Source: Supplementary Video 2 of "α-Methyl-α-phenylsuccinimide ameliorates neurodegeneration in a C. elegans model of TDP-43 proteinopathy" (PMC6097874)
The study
The authors choose compounds structurally similar to the antiepileptic drug ethosuximide, screen them for bioactivity in a Caenorhabditis elegans seizure assay, and then test a selected compound in a worm model of neurodegeneration.

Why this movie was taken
It illustrates the seizure assay with ethosuximide; a companion movie shows the related compound succinimide. The assay uses adult unc-49(e407) worms (1 to 3 days old), which lack a GABA-A receptor. Worms are pre-incubated with the compound in a liquid droplet for 2 h, then exposed to the pro-convulsant pentylenetetrazole (PTZ, 7 mg/mL) for 15 min, and scored over 30 s. A head bob is scored when the head extends from the body and shrinks back. The frames show one worm in a single panel, with no fluorescent marker, labels, clock or scale bar. The dose used in this movie, the frame interval and which end is the head are not stated; that the clip covers the scoring period is likely but not stated.

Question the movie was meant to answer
How does an unc-49 worm treated with ethosuximide move during PTZ exposure, and does it show head bobs?

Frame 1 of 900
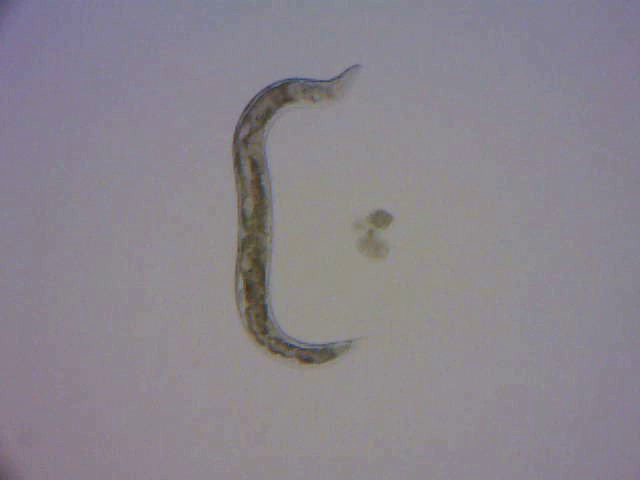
The animal is an adult C. elegans whose body-wall muscle runs in dorsal and ventral bands. Normally, cholinergic motor neurons contract one side while GABA from D-type neurons relaxes the other through UNC-49 receptors, so bends can alternate. This unc-49 mutant lacks that receptor; in other work such worms co-contract both sides and shorten when touched. PTZ blocks GABA-A receptors in vertebrates, but here it must act through other targets; in other work it makes unc-49 worms bob their heads while the posterior is paralysed (PMC6200019). The assay asks whether ethosuximide suppresses those bobs. In mammals it is thought to act partly on T-type calcium channels, yet in worms its protection survived loss of the T-type channel CCA-1 (PMC6200019), so its target here is open.

The worm now holds a broad C, both ends curving toward the same side around a fairly straight midbody, so muscle on the inner side is shorter at both bends. Only the tip of the paler end turns slightly the other way. The worm can therefore still bend asymmetrically, and it is not locked in a straight, shortened, whole-body contraction. Pigmented intestine runs almost to one finely tapered end, probably the tail; the opposite end is paler, as expected where the pharynx lies, so I tentatively call it the head, although its tip is slightly defocused. A single posture cannot show whether it is bobbing, swimming or still.

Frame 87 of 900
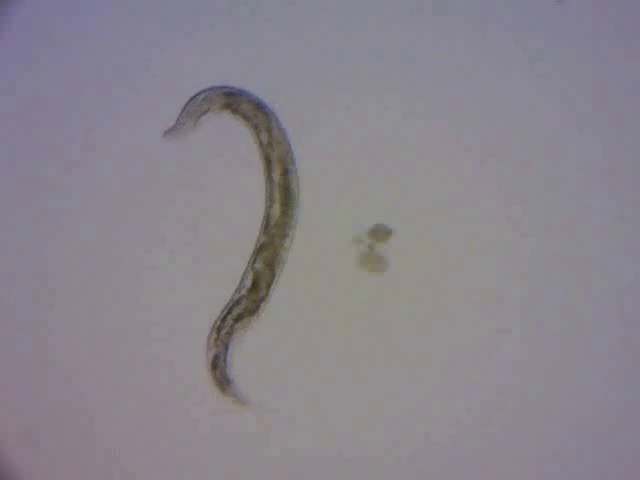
The worm makes one smooth bending stroke, with the muscle activity switching sides first at the head and then progressively down the body. The paler tip swings across to the opposite side, and the neck and anterior body follow until the front half curves the other way, while the tail keeps its original bend. This head-to-tail order fits a forward undulatory wave and strengthens my head assignment.

Dorsal and ventral muscle can therefore still alternate without UNC-49. In other work, cholinergic head circuits and stretch-sensitive B-type motor neurons are thought to start and pass on such waves, while GABA inhibition matters most for fast undulation. If the clip spans 30 s, this half-cycle takes nearly 3 s, far slower than wild-type swimming.

The head sweeps sideways, with no clear lengthwise extension and retraction, so I see no bob, though a very brief one could be missed. That agrees with protection by ethosuximide, but cannot show it without an untreated PTZ control.

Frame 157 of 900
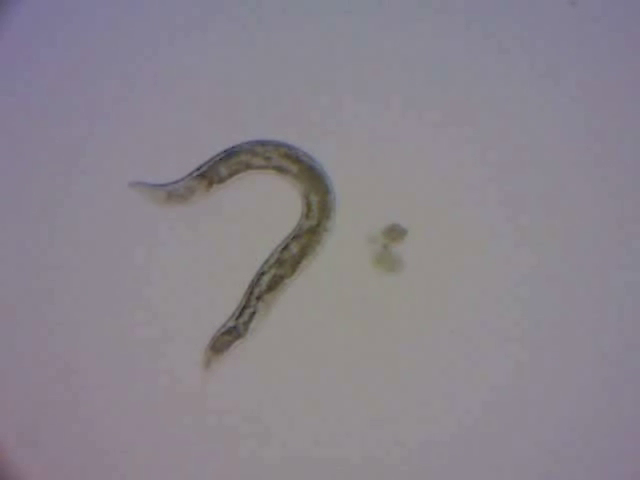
The worm finishes one bending wave and starts the next. The bend made by the anterior body deepens and moves back to midbody, while the old opposite bend in the tail flattens out. The posture then barely changes for a moment before the head swings back outward and the neck begins to curve the other way.

So the inner-side muscle of the midbody stays contracted while neck muscle on the opposite side takes over. Control is therefore still local and sequenced, without UNC-49. Probably the head circuit switches sides, and cholinergic B-type motor neurons, sensing the bend ahead of them, pass the earlier one backward.

A rounded body, probably the terminal bulb of the pharynx, now shows in the pale end just ahead of the dark intestine, which makes the head assignment firmer.

The outward swing could be mistaken for a bob, but the distance from intestine to head tip stays about the same and no retraction follows, so it is steering or swimming, not a scored event.

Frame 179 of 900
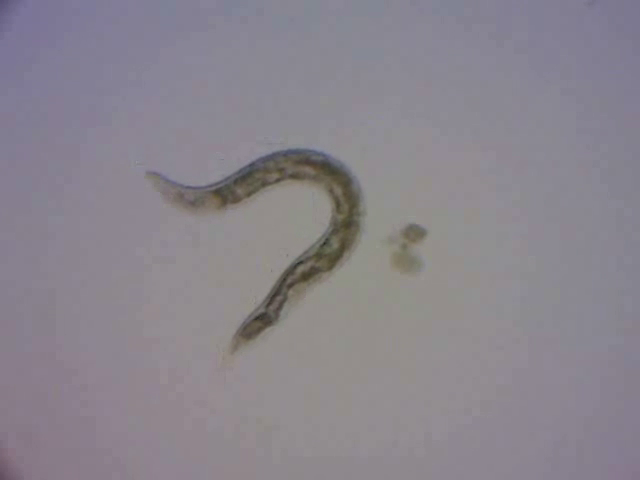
The worm carries its new bending wave forward slowly, with opposite muscle sides active in different body regions at once. The neck bend deepens as the head swings further outward, while the older, opposite bend shifts a little from midbody toward the tail and draws the tail tip inward. This extends the head-to-tail sequence already seen and argues that the earlier pause was a turnaround between strokes, not paralysis.

Muscle on the new inner side of the neck is probably taking over under head motor control, while B-type neurons keep the older bend moving behind it. The change is small and smooth, over roughly 0.7 s if the clip spans 30 s. The worm gains little ground: most of its apparent travel is shared by the debris beside it, so it is drift of the field or liquid.

The pale pharyngeal region keeps about the same length and does not shoot out and recoil, so again I see no bob.

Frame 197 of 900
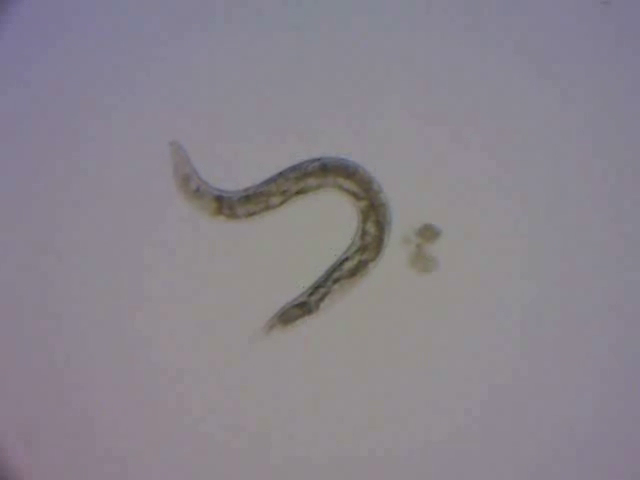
The worm strengthens the new bend in its neck and now holds a clear S, with opposite muscle sides shortened in the neck and midbody. The head turns outward steadily by roughly 30 to 40 degrees, about 0.6 s if the clip spans 30 s, without jerking or reversing. The midbody bend stays strong, so neck muscle probably shortens under head motor drive while cholinergic B-type neurons hold the older bend behind it.

The worm also swims forward on this S. Relative to the debris, the front of the intestine gains about 4% of body length and the tail about 6%, both almost entirely along the body's own axis. The tail is therefore drawn along the body's path rather than just swung inward, so the bends are producing thrust; counter-rotation against the turning head can add little. The neck bend itself is active, since the head turns far more than the trunk.

The distance from the front of the intestine to the head tip stays nearly constant, so the pharyngeal region pivots sideways and does not extend and retract. I again see no head bob, and no whole-body shortening.

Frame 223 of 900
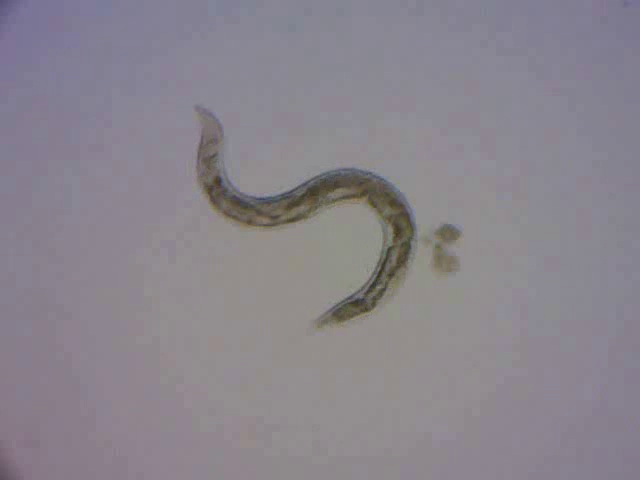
The worm passes its neck bend backward into the anterior trunk, and in the last third of the interval the head tip hooks to the opposite side. Head muscle has therefore probably switched sides while the trunk still holds the earlier bends, with cholinergic SMD and RMD head neurons the likely drivers. A brief foraging flick of the nose would look similar. In other work, losing GABA input to head muscle, here carried by RME neurons, exaggerates head swings; nothing so extreme shows here.

The worm keeps swimming forward. Relative to the drifting debris, the head tip, front of the intestine and tail all advance along the body's path by roughly 6% of body length, in about 0.9 s if the clip spans 30 s. The travelling bends therefore continue to generate thrust.

Because the intestine advances with the tip and the pale region keeps its length, this is whole-body movement; I see no extension and recoil to score as a bob.

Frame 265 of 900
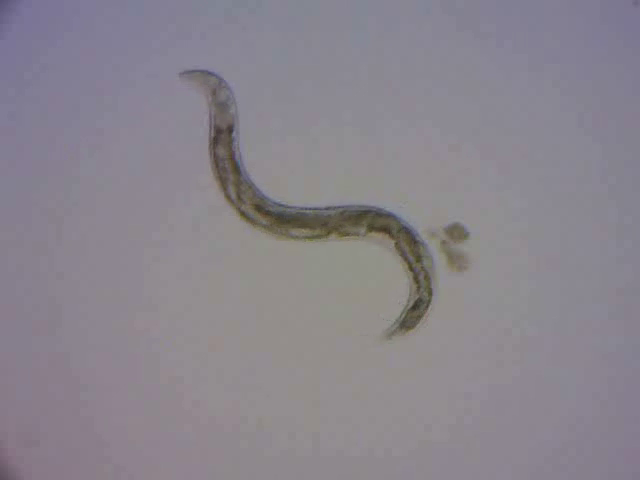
The worm sustains forward undulation: the bend begun at the head deepens steadily and holds while the trunk bends move toward the tail. The head hook now takes in most of the pharyngeal region, so it was a real switch of side, not the brief foraging flick I allowed for earlier. Three bends of alternating side now coexist, which requires opposite muscle bands to be active in neighbouring regions. The midbody opens as its old bend shifts into the posterior third, fitting B-type neurons passing activity backward.

Relative to the debris, the front of the intestine advances by about 8% of body length, in 1.4 s if the clip spans 30 s. This slow, several-bend posture resembles crawling more than the fast C-shaped swimming of wild-type worms, perhaps because the worm touches a surface or because drug or genotype slows it.

The pharyngeal region advances with the intestine, without recoil, so I see no bob.

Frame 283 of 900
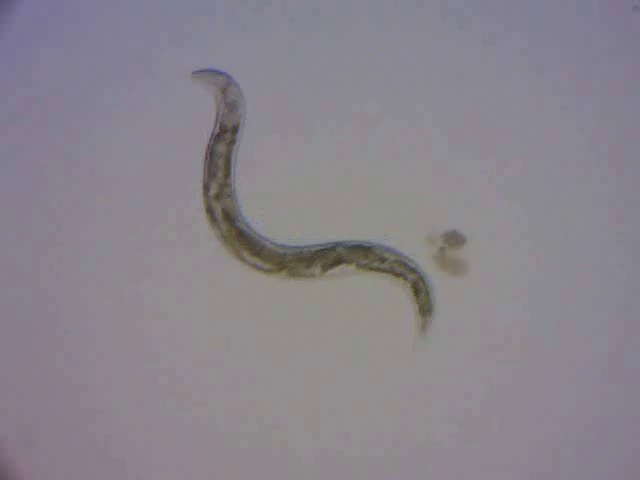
The worm's wave runs out through the tail. The posterior bend loosens and the tail swings steadily outward by nearly a tenth of body length, while the opposite bend behind the neck spreads back to midbody. The inner posterior muscle therefore lets go without UNC-49-mediated inhibition, probably because cholinergic drive falls and opposing muscle and the elastic cuticle straighten the body. This release again argues against lasting co-contraction.

Meanwhile, the midbody slips sideways instead of following the anterior body's track, and the front of the intestine gains only about 2% of body length relative to the debris in 0.6 s, if the clip spans 30 s. That weakens my surface-contact idea: the worm is probably moving slowly in liquid with poor traction.

The head hook persists as the head tip shifts slightly sideways. The pharyngeal region stays the same length, so I see no extension and retraction to score as a bob.

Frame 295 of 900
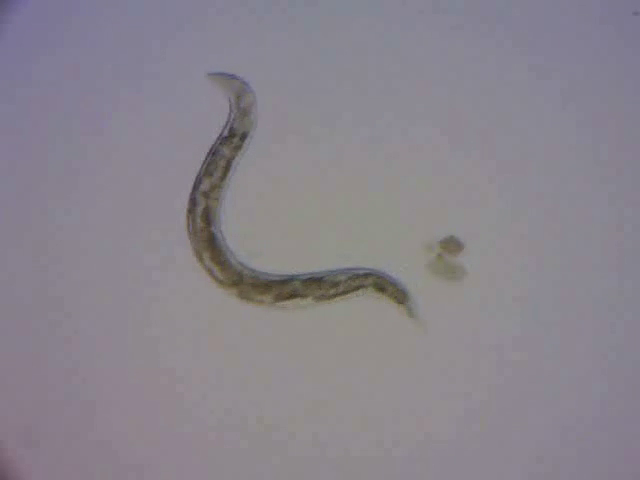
The worm closes its midbody bend into a deeper C while the opposite bends on either side behave differently: the head hook tightens against the neck, and the tail bend keeps loosening. Muscle along the inside of the midbody is therefore probably still shortening, while head muscle on the other side holds its own contraction and the opposing tail muscle releases. That is the same head-to-tail order as before, now about 0.4 s further on if the clip spans 30 s, and it remains smooth.

Relative to the debris, the front trunk and tail swing toward the inside of the C while the midbody bulges outward by roughly 5% of body length. This is what a flexible body closing in viscous liquid should do with little net thrust, and it supports poor traction over surface crawling.

The head tip shifts sideways together with the front of the intestine, and the pharyngeal region keeps its length. The head is carried by the trunk's bend rather than extended and retracted, so I see no bob.

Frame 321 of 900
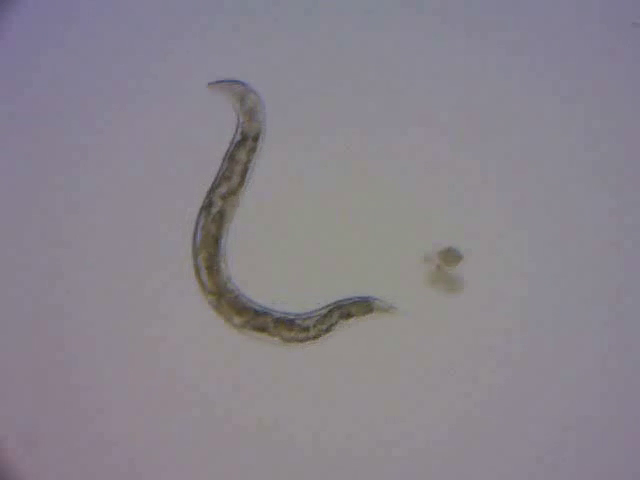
The worm passes its large trunk bend into the posterior third while the tail's opposite bend nearly runs out, so the wave is still travelling head to tail. The tail uncurls steadily through the interval, and the front trunk straightens as the bend moves behind it. Posterior muscle is probably changing over as B-type neurons pass activity backward, with elastic recoil helping the tail.

Relative to the debris, the front of the intestine gains about 4% of body length in 0.9 s, if the clip spans 30 s, and the tail is drawn forward and inward. The stroke therefore produces thrust again, so the poor traction I inferred earlier probably belonged to one phase of the stroke.

The head tip hardly advances while the intestine does, slightly shortening the straight-line gap between them. This could look like retraction, but the head hook deepens and extends toward the neck, so the pharyngeal region is probably curving rather than shortening. With no extension and recoil, I see no bob.

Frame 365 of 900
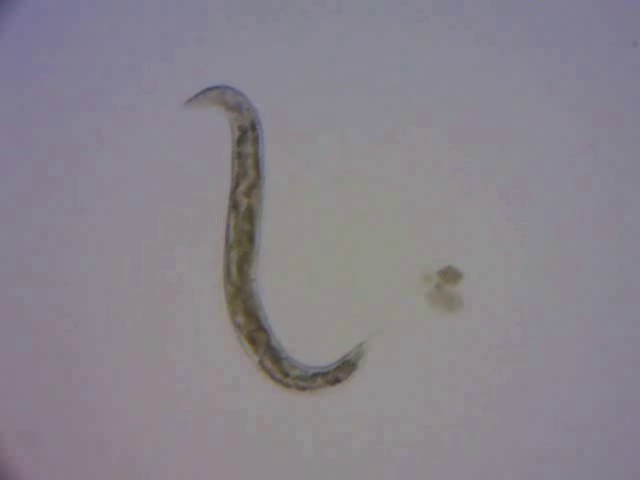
The worm completes the wave at its rear: the tail's old opposite bend flattens out first, then the tail tip curls the other way and joins the large bend, which has moved to the posterior end. The trunk ahead of it straightens, giving the worm a J shape. The reversal argues that the tail did more than relax elastically. Muscle on its new inner side probably shortens as posterior B-type neurons are recruited, though bending passed on mechanically from the body ahead may contribute.

Relative to the debris, the front of the intestine advances by about 6% of body length in 1.5 s, if the clip spans 30 s, so the slow forward stroke continues.

The head tip moves steadily outward, which could look like an extension. However, the front trunk turns in the same direction by nearly as much, the intestine-to-tip gap changes little, and no recoil follows. The head keeps its hook and is largely carried by the trunk, so I see no bob.

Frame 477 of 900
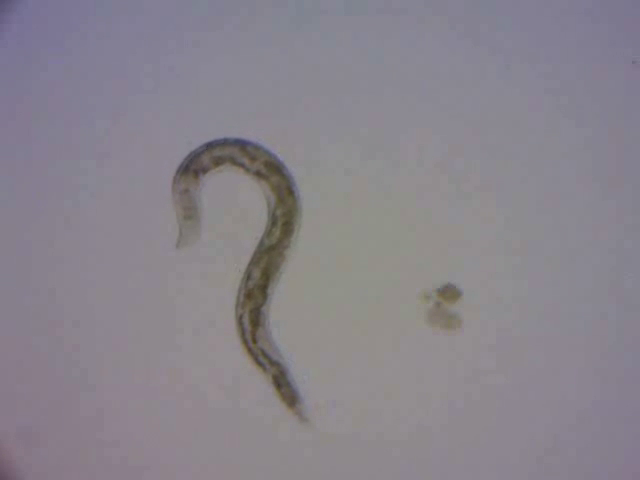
The worm finishes one wave and starts a deep turn. For about half the interval, the old bend runs off the tail tip and the trunk becomes almost straight without obvious shortening, so this looks like a gap between strokes, not co-contraction. The long-held head hook then deepens and spreads back over the front of the intestine while the pharyngeal region straightens. Anterior muscle on that side is probably being recruited behind the head, through B-type neurons.

An opposite bend appears at midbody, although the head never switched sides to launch it, so my purely head-to-tail account was incomplete. The anterior curl may counter-rotate the trunk against viscous drag; alternatively, cord motor neurons may start the bend locally, as other work shows they can.

Relative to the debris, the tail is drawn headward by roughly 10% of body length as the turn forms, partly through bending. The head curls inward with the neck and does not extend and recoil, so I see no bob.

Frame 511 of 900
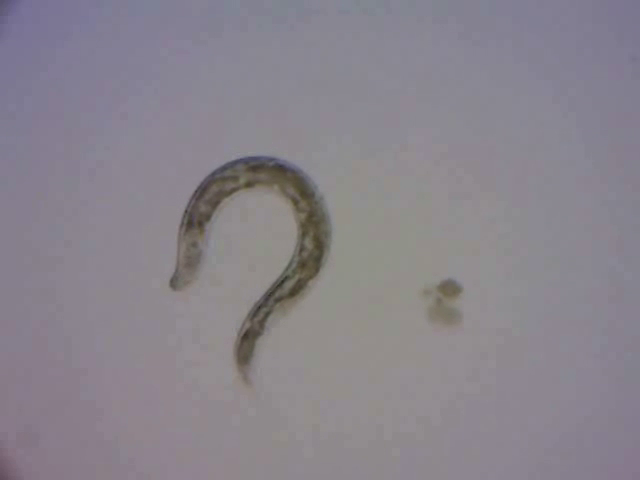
The worm drives its deep turn backward along the body and swims forward on it. The bend that began at the head now spans the front trunk and midbody as a wide arch, and the opposite bend has moved from midbody into the tail. Because that opposite bend travels on instead of fading, passive counter-rotation alone no longer explains it. Cord motor neurons, probably B-type, are likely sustaining it even without a head switch to launch it.

Relative to the debris, the head tip and the front of the intestine both advance by roughly 10% of body length in 1.1 s, if the clip spans 30 s. This is among the most effective strokes so far, quickest early on.

Late in the interval, the nose turns slightly outward, probably a small head-muscle contraction on the other side. The tip then nearly stops while the intestine edges forward, and the pharyngeal region comes to look roughly a tenth shorter. A true retraction could do this, but the nose also becomes blunt and dark, so the head is more likely tilting out of the plane of focus. No extension preceded it and nothing repeats, so I do not score a bob.

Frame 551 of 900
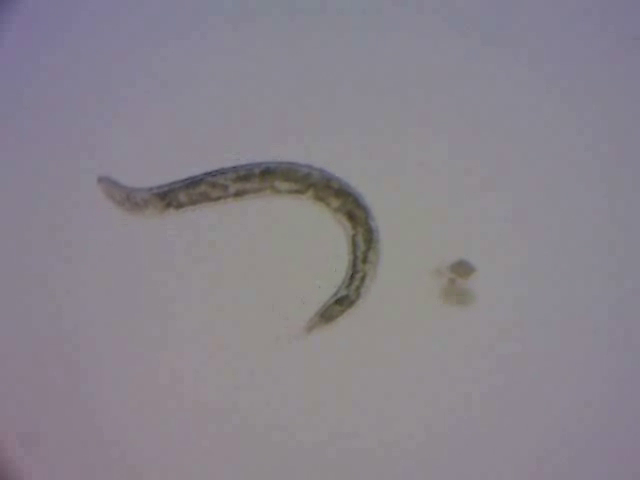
The worm starts its next stroke from the head, so the slight nose turn at the last note was the beginning of a full switch of side. The nose hooks outward first, fastest in the early part of the interval, and the bend then spreads over the pharyngeal region and into the neck. Head motor neurons, probably SMD and RMD, drive this, so the usual head-first order returns after the locally started midbody bend.

Behind it, the old arch moves into the posterior half as the front trunk straightens, and the tail's opposite bend runs out. Relative to the debris, the tail advances headward by roughly 10% of body length over 1.3 s, if the clip spans 30 s. The front trunk mostly swings sideways while the rear bend bulges outward, so much of the motion is reshaping rather than thrust.

The large head-tip excursion could suggest extension, but neck bending and trunk opening carry it, and no recoil follows. I see no bob.

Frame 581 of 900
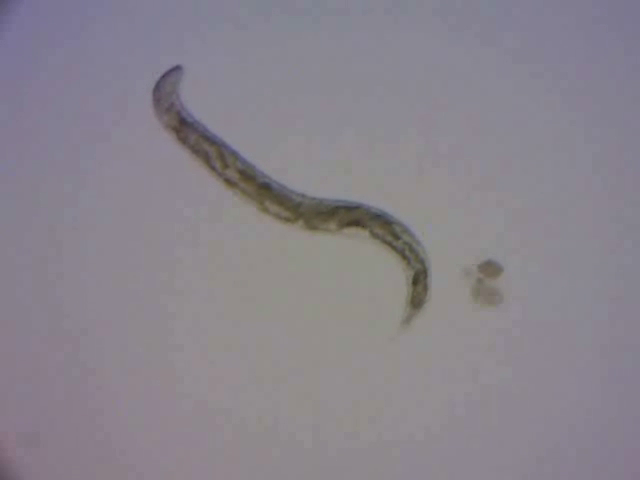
The worm extends its new-side bending into midbody and pushes the old arch into the posterior third, ending in a clear S. The head hook roughly doubles to about a right angle. The front trunk swings some 50 degrees toward the same side, fastest in the second half of the interval, over about 1 s if the clip spans 30 s.

The front trunk stays nearly straight while midbody begins to bend, so I cannot trace one bend from neck to midbody. Either a shallow wave passed, or B-type neurons started bending locally, as may have happened in the earlier deep turn; drag on the swinging trunk may also contribute.

Relative to the debris, the front trunk and tail swing outward as the arch opens and midbody shifts the opposite way. This is mainly reshaping, with little clear thrust.

The large head excursion rides on the trunk's swing. The pharyngeal region also looks roughly an eighth shorter, even measured along its curve, so the tighter hook is not the whole explanation; the dark, blunt nose suggests the head is tilting out of the plane of focus. The change is single and no recoil follows, so I see no bob.

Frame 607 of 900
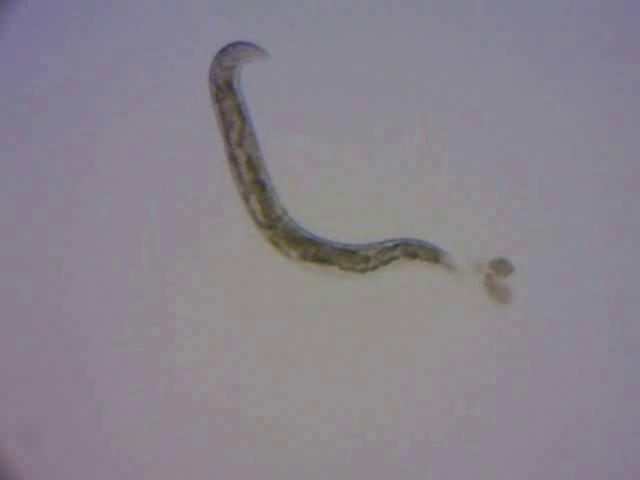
The worm drives its new midbody bend to roughly 75–80 degrees and spreads it backward, pushing the old opposite bend out toward the tail, where it becomes shallow. Most of this closing happens in the first half of the interval, then slows, over about 0.9 s if the clip spans 30 s. The front trunk stays straight between the head hook and midbody bend, which curve to the same side. Because the midbody bend keeps growing and spreading, drag alone is an unlikely cause; local activation by B-type neurons looks more likely, though a shallow wave through the trunk remains possible.

Relative to the debris, front trunk and tail swing toward the inside of the bend while midbody bulges the other way, so reshaping again outweighs thrust. Body length along the midline hardly changes, arguing against co-contraction.

The head tip travels far, but the trunk's swing carries it and the hook tightens slightly. It does not extend and recoil, so I see no bob.

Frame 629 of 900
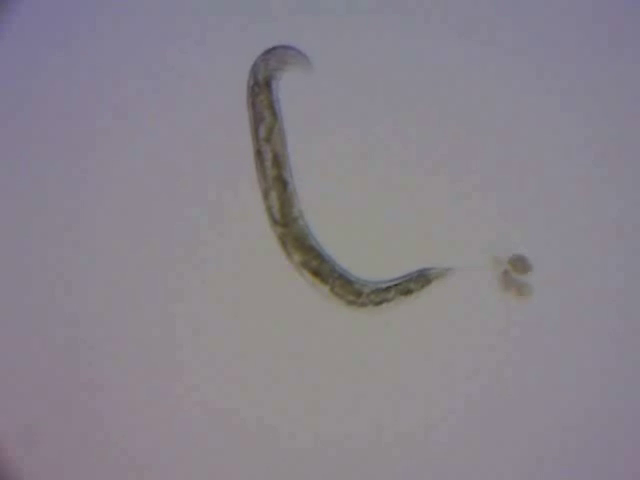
The worm carries its midbody bend into the posterior third, ending the opposite bend in the tail. The tail's curve flattens steadily and is essentially gone before the interval ends, while the bend ahead of it sharpens and the trunk–tail angle closes to roughly 100 degrees, in about 0.7 s if the clip spans 30 s. However this bend began, it now travels as a wave. B-type neurons are probably recruiting posterior muscle on its inner side as the opposing muscle lets go, again without UNC-49.

The tail sweeps close to the debris, which itself begins to turn, so the worm is stirring the liquid around it and the debris is a poorer reference here. Relative to it, the tail is drawn headward by about 5% of body length as the rear bend bulges outward, and the front of the intestine moves by a similar amount but mostly sideways, so this phase gives little clear thrust.

Head muscle keeps its hook, about as tight as before, with no new switch of side. The tip is carried along with the front trunk and dips toward the neck; it is defocused, but shows no extension and recoil. I see no bob.

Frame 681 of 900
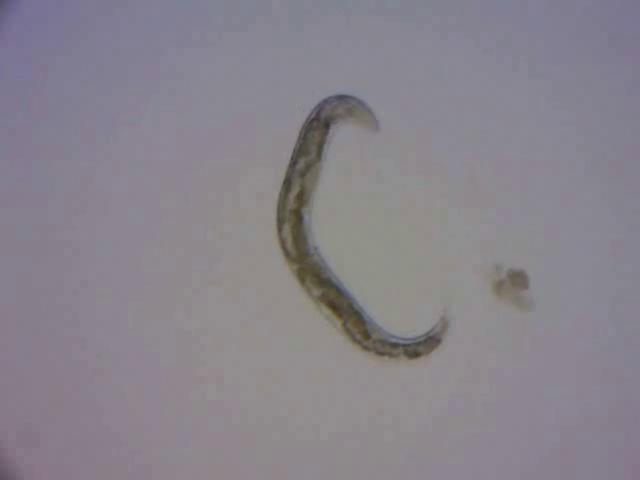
The worm now bends its head, midbody and tail all to the same side, so one longitudinal half of its muscle dominates and no opposite bend remains. The tail curls inward first, mainly in the first half of the interval, as the rear bend reaches it. The midbody then sharpens and swings the front trunk inward by about 25 degrees, over 1.7 s if the clip spans 30 s. Between these two bends the posterior trunk straightens, so this second midbody bend is newly recruited, probably by B-type neurons relaying the long-held head hook or acting locally. A small notch halfway along the inner edge may be the vulva, which would make this side ventral.

Despite the tailward wave, the worm gains no headway: the trunk slips tailward by roughly 4% of body length relative to the debris. The debris is still turning in the flow beside the curling tail, so the size of this slip is uncertain.

The head rides steadily inward on the trunk; the slightly larger intestine-to-tip gap fits a looser, better-focused hook. Without recoil, I see no bob.

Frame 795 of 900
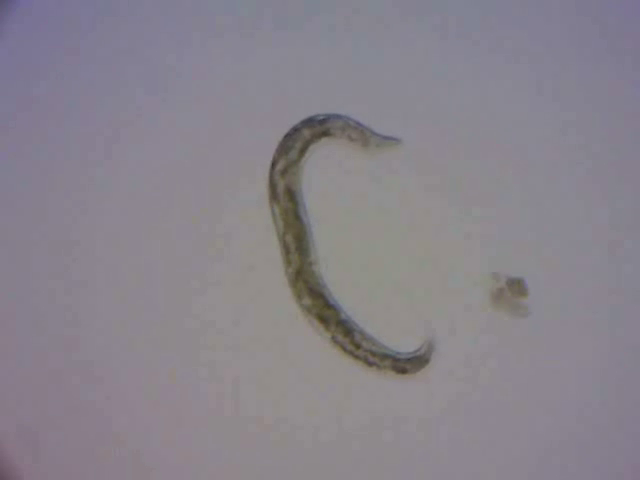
The worm completes the midbody bend that formed last time and builds another turn toward the same side, without an obvious head switch between them. The bend travels into the posterior third and merges with the tail curl, which loosens briefly and then tightens again toward the tip. Meanwhile the front trunk swings outward, fastest before mid-interval, and briefly takes a shallow opposite curve. Opposing trunk muscle is probably recruited weakly by cord motor neurons, though drag could contribute. The long-held head bend then spreads backward, probably through B-type neurons, and replaces that curve, leaving a broad C. Such bias toward one side may come from persistent head motor drive. A slight outward nose turn at the end may begin another switch.

Relative to the debris, the body slides forward along its own path by about 6% of its length in 3.8 s, if the clip spans 30 s, but the front of the intestine swings out and back and ends almost where it began. The net gain is therefore small.

The head tip also swings out and back with the trunk and neck. The pharyngeal region comes to look about a fifth longer as the hook opens and the nose returns to focus, a single change that does not recoil, so I see no bob.

